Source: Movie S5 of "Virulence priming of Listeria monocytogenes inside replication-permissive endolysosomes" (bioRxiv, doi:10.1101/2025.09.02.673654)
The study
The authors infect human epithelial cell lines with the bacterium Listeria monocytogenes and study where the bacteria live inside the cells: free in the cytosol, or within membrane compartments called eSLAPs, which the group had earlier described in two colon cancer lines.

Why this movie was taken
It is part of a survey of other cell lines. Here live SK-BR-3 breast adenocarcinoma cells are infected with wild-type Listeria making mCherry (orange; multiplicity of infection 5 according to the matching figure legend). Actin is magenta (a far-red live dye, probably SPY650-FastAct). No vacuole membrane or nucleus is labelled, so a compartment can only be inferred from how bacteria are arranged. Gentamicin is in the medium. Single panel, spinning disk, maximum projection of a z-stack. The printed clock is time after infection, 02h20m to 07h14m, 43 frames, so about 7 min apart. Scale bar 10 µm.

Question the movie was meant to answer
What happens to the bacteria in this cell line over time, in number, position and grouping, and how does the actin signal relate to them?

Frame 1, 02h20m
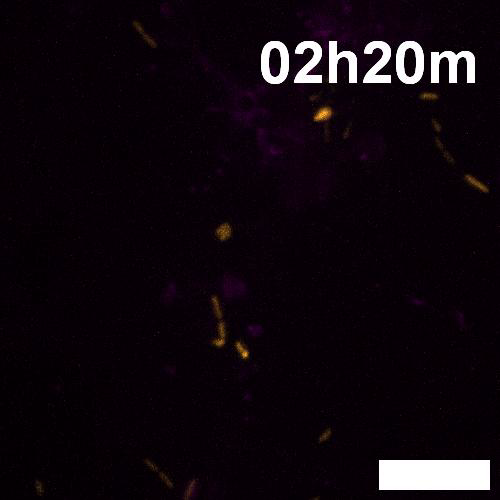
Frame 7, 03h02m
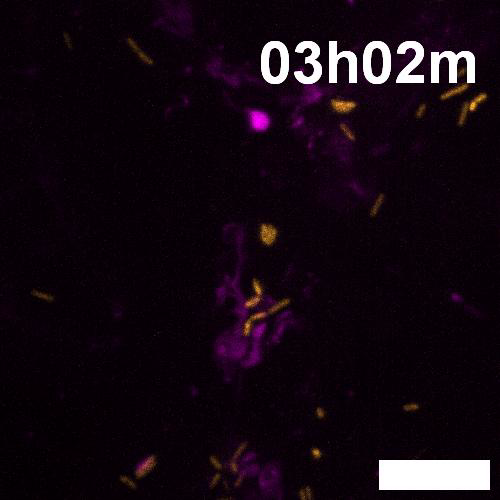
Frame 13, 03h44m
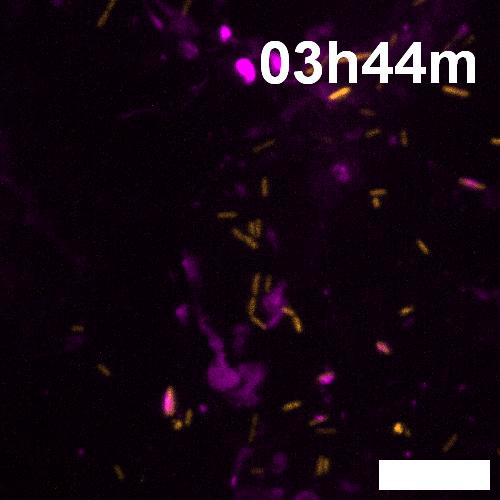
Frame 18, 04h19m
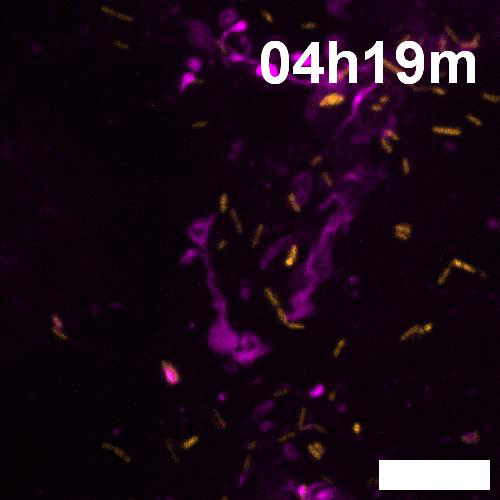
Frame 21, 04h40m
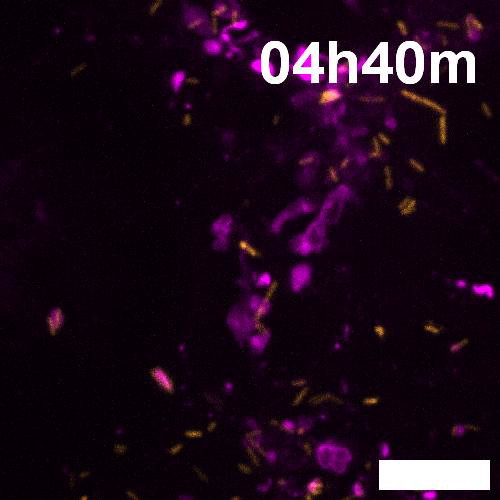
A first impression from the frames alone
One packet grows into a round rosette with a dim centre, then opens into separate rods within two frames. Seen: the packet stays together from 02h20m, its projected area about doubles, and at 03h16m-03h30m it is round, about 2 µm across, with a scalloped edge and dim middle. It is loose at 03h37m and scattered by 03h44m. Established: eSLAPs in LoVo cells grow and rupture. Inference: rods pressed against a membrane around a lumen, then rupture, fit better than adhering daughters because rounding comes before an abrupt release. It is the only group in the field that does this, and it opens at only about five visible rods, so the trigger may not be simple overfilling.

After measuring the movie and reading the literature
Listeria packet grows, then scatters: a known vacuole
A tight packet of Listeria in a breast cancer cell grows for about 70 minutes and then falls apart into separate bacteria, which the authors already show in a supplementary figure as the growth and opening of a bacteria-filled vacuole.

What cannot be tested comes first: this movie has no membrane or cytosol-exposure marker, so the vacuole around this one packet is inferred, and the cause of its opening is untested.

Listeria usually leaves its entry vacuole quickly. In some epithelial cells a minority divides inside a vacuole called an eSLAP and escapes hours later. The first reader saw a packet in SK-BR-3 cells grow, round up and open, and proposed such a vacuole.

The observation holds for 1 of 1 packet. From 02h20m to 03h30m it stays compact, area rises from 1.5 to 3.3 µm² and summed signal 2.7-fold. At 03h37m its outline breaks (solidity 0.96 to 0.72), and the rods are apart by frame 14. Signal in a fixed window barely changes at opening, so focus loss is unlikely. Three details fail or weaken. The dim centre is equally strong at frame 6, when the packet is a rectangle of parallel rods; the packet was as round at frame 3 as at frame 11; and five rods is probably an undercount, about seven by signal. Another group in the field tightens into a bundle and stays together, so bundling alone proves nothing.

Compact packets also disperse in 8 of 8 cases in five other movies, covering MCF-7, Huh-7, HCT 116, LS174T and LoVo. Growth beforehand is clear in 5 of 8; a small MCF-7 packet did not grow, and two LS174T packets, measured for only 21 minutes, changed little. In the LoVo movie Gal8 surrounds the mass and flares as it opens, as the paper quantifies.

The paper already shows this event: Fig S1B marks this packet at 02h20m and 03h30m and shows it opened at 03h37m, and Fig S1A shows an LC3- and LAMP1-positive SK-BR-3 packet. The group's 2020 paper (PMC7580998) describes spherical packing, then rupture, release of tension and dispersal. 

The remaining suggestion was that opening at few rods argues against overfilling. SK-BR-3 is not special: packets open at 2.7 and 6.0 µm² in MCF-7, and at 3.1 and 3.8 µm² in LS174T. The spread, up to 9.2 µm², fits poorly with one shared size limit, but these are uncalibrated projected areas of eight packets. The authors already propose a chemical trigger, PlcB. Volume at rupture, measured in many eSLAPs with a membrane reporter, would test it.

Verdict: real, most likely correctly interpreted, and already in the source paper. Low interest.

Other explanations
1. Daughters adhering in the cytosol that later separate, about 4%. For: at frames 5-6 the packet is a rectangular bundle of parallel rods, and a group near x 345, y 195 goes from two loosely touching rods (frame 13) to a bundle still together at frame 29, so tight bundles alone do not prove a vacuole (that bundle could itself be vacuolar; unlabelled). Against: abrupt opening, and the marked LoVo equivalents.
2. Focus or projection effect, about 1%. Against: fixed-window signal almost unchanged across opening, rods then move apart.
3. Trigger by simple overfilling (a rival about cause, not identity): untested. Last compact areas: SK-BR-3 3.3; MCF-7 2.7 and 6.0; Huh-7 7.6; HCT 116 8.4 and 9.2; LS174T 3.1 and about 3.8 µm². One common size limit fits poorly, but these are projected areas, thresholded on uncalibrated displays, in different lines, and MCF-7 is downsampled (213 px). A limit that differs from vacuole to vacuole is not excluded.

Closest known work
Nearest: PMC7580998, opened by keyword passages. Same: Listeria multiply in long-lived vacuoles, 'packed in a spherical configuration', and when the vacuole ruptured 'membrane tension was released and bacteria dispersed' (S9 Fig legend); rupture at different times (4 h 25 min and 7 h); cytosol probe binds only at rupture. Differs: LoVo and Caco-2, not SK-BR-3, with LLO-FAST marking the vacuole. New beyond it: only the cell line, and the source preprint reports that. PMC8746789 (macrophage vacuoles) and PMC5708623 (late LisCVs): abstract openings only, different compartments.

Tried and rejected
Dim centre as evidence of a lumen: rejected, equal at frame 6. Rounding as precursor: rejected, frame 3 is as round as frame 11. SK-BR-3 opening unusually small: rejected after opening S3 and re-examining S4. Faster growth: fitted doubling 59 min (area) and 42 min (signal) against 102 ± 36 min published in LoVo eSLAPs; this disagrees with the published rate but is one thresholded object over 70 min on a compressed projection, so it is not claimed. Searches on size thresholds and on Listeria in SK-BR-3 gave nothing closer.

